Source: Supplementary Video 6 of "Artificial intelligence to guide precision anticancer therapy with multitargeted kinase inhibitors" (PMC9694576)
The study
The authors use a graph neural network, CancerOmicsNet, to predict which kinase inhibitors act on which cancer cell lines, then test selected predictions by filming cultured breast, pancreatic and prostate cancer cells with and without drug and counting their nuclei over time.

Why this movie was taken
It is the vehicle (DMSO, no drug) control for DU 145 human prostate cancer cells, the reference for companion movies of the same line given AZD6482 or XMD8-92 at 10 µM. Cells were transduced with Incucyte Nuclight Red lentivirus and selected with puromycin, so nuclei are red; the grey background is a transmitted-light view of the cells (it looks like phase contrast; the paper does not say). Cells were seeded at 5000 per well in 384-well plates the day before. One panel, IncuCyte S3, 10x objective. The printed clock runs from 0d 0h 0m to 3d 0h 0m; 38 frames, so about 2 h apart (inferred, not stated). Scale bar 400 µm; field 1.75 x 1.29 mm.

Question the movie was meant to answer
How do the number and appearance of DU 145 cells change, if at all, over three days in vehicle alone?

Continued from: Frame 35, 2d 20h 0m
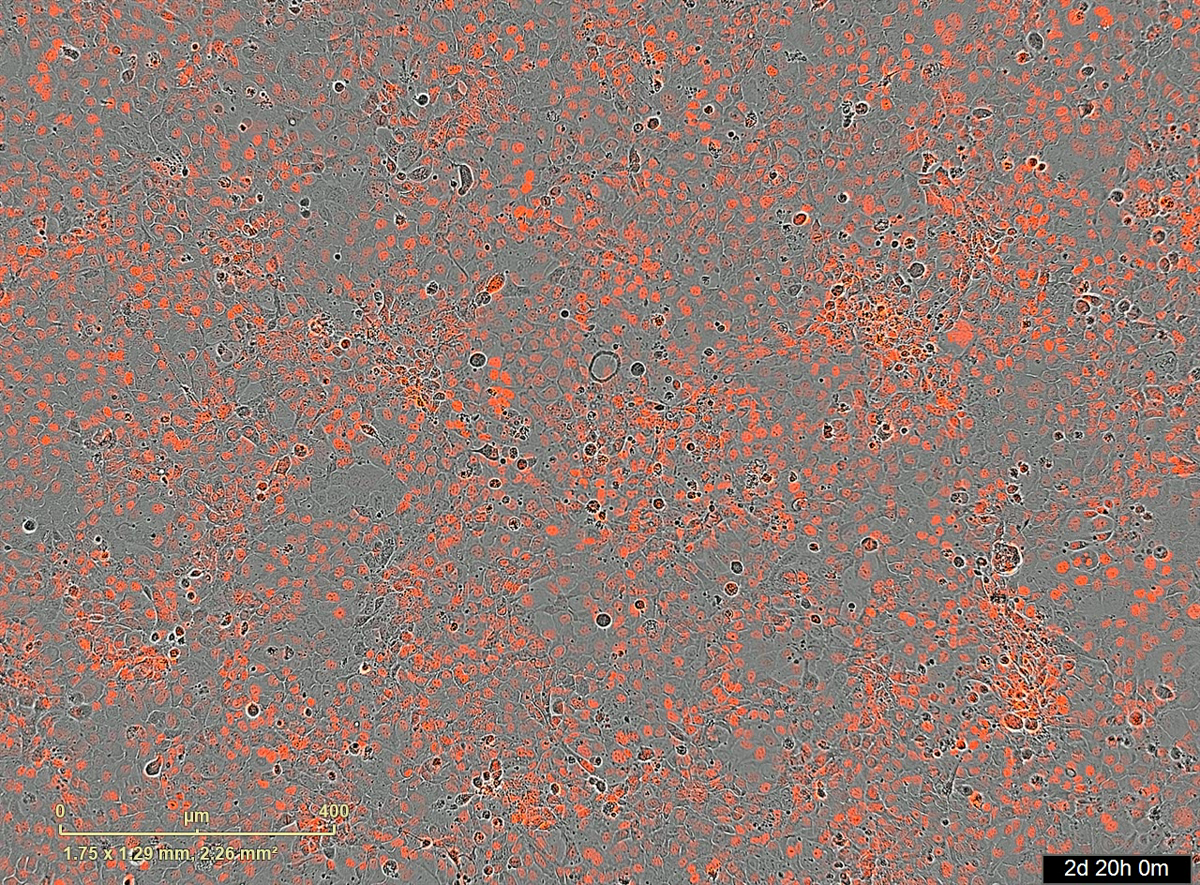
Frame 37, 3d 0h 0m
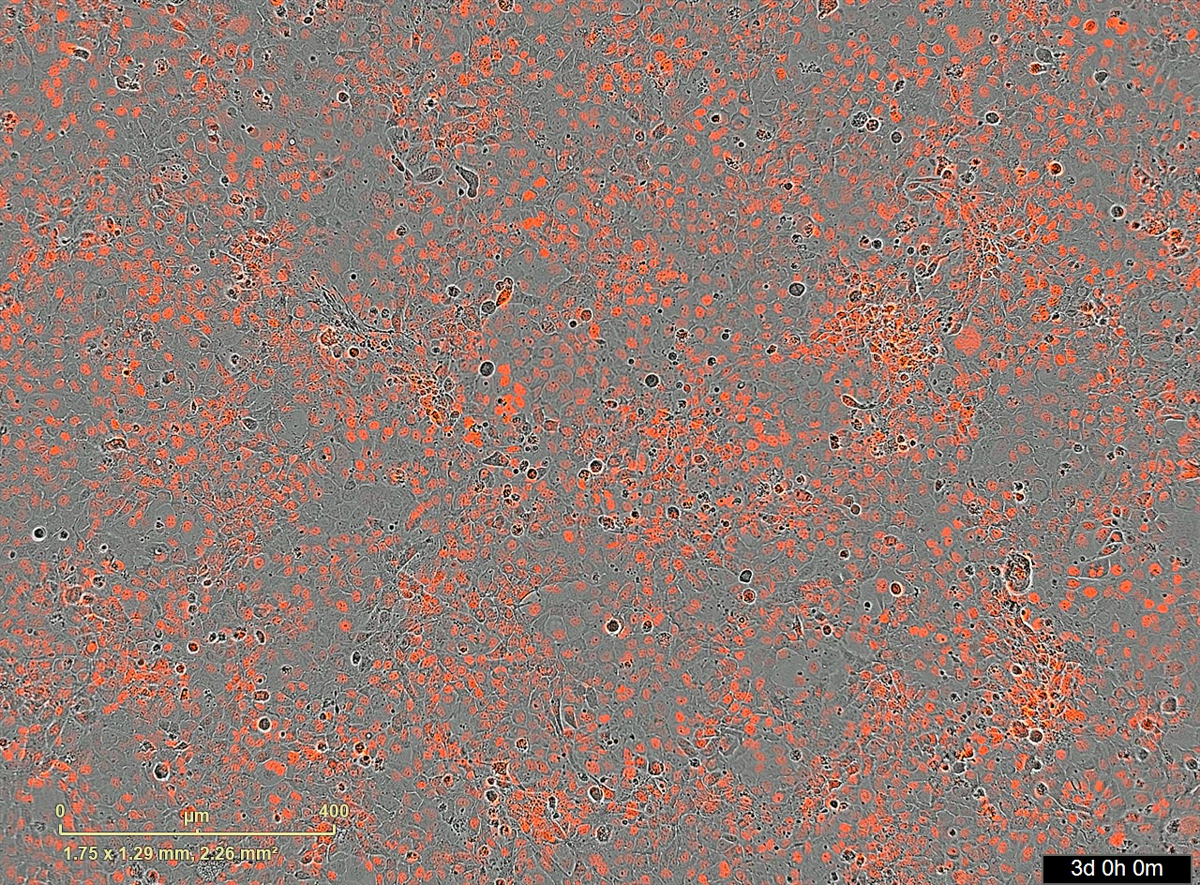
The thin giant cell ends the movie still rounded. Through 72h it remains a vesicle-packed oval on the tip of the lower ridge, about 10 h after rounding, with no respreading, daughters or break-up. Lasting adhesion loss from damage now looks more likely than another contraction cycle, though mitotic arrest is not excluded. The clear ring flattens by 70h and is gone by 72h, as a fluid-filled blister would if it drained or burst, although a loose membrane ghost could simply have drifted away.

By 72h, cells between two crowded clusters form a taut, spindly bundle, probably drawn out by contractile pulling. The intensely labelled giant survives, its nuclear mass rounder and more speckled. A pavement of flat cells whose nuclei carry almost no label, one of them broad with a dim nuclear cluster, persists beside a curved row of bright nuclei; the sharp difference in label suggests the row belongs to neighbours. Such cells escape a Nuclight count.

Under DMSO, then, the DU 145 sheet stays attached and roughly doubles its labelled nuclei, from about 1400 to 2800 in three days. Half the starting number is added in the first 20 h, and only about an eighth more accrues from 40h to 72h, while scattered death and marked contractile rearrangement continue.

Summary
DU 145 cells grow as an attached epithelial sheet whose density reflects division, migration, space and scattered death. At 0h the sheet was already nearly continuous, with modest sparse patches. Labelled nuclei rose from about 1400 to 2100 by 20h, 2500 by 40h and 2800 by 72h, so growth slowed as the layer packed, and mitotic figures at 20h and 24h show that division contributed. From about 40h, cells increasingly drew into spindly bundles and crowded ridges, prominent at 58h and 72h, suggesting contractile pulling within a dense layer. Rounded, granular or vacuolated cells persisted at a roughly constant number, without general collapse.

Giant cells behaved differently. A pale multinucleate giant contracted at 16–18h and respread by 30h with its nuclei in separate groups, traceable by their dim label. It contracted again by 48h, respread by 56h, then collapsed and stayed rounded from about 62h to 72h. A brightly labelled giant kept its nuclear mass throughout while changing shape. In a bunched group near the field's edge, a large cell held a mitosis-like state from about 42h to the mid-fifties, rounded by 58h and flattened by 62h with granular label.

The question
In vehicle alone, labelled DU 145 nuclei about double over three days; other counting settings give 1.8- to 2.3-fold. The first 20 h fit a doubling time near 34 h. The gain is then only about a fifth from 20h to 40h and an eighth from 40h to 72h. Total labelled area rises 2.3-fold and is still creeping up at the end, so crowding probably hides some late nuclei, and very weakly labelled cells are missed. The same count gives about 1.7-fold in the AZD6482 companion and 1.8-fold in XMD8-92, with a late rise of rounded bodies under AZD6482 that vehicle lacks; these are single fields, so the differences are only suggestive. Appearance changes from a flat, fairly even layer at 0h to tightly packed nuclei and uneven, bunched clusters at 58h and 72h. One field without an untreated control cannot exclude a DMSO effect.

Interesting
First, a pale giant cell contracts and respreads repeatedly. This could be cycling adhesion and actomyosin tension, or failed mitosis, which the splitting of its nuclear cluster after 16h would also fit. The 48–58h cycle is fairly certain; that it is the same cell throughout is likely, because its dim nuclei stay traceable, but separate daughter giants are not excluded. Imaging every few minutes with chromatin, actin and death reporters would separate these, with myosin inhibition testing contraction.

Second, neighbours bunch into ridges near giant cells, from about 40h to 72h. The bunching is clear, but any role for the giants is a guess, since crowded clusters also form elsewhere and in the XMD8-92 companion. Traction-force imaging, laser ablation of giants and comparison across seeding densities could test it.

Third, a large cell in the edge group carries label spread through its cytoplasm around a dark bar for many hours from 42h, then rounds and flattens with label in many granules and no visible daughters. Prolonged mitotic arrest followed by slippage into a micronucleated cell would explain this and would be a route to new giants; slow death is the alternative. I am confident of the change in pattern but not its cause. A histone marker, a nuclear-envelope or cGAS reporter, and a caspase dye at higher magnification would help.

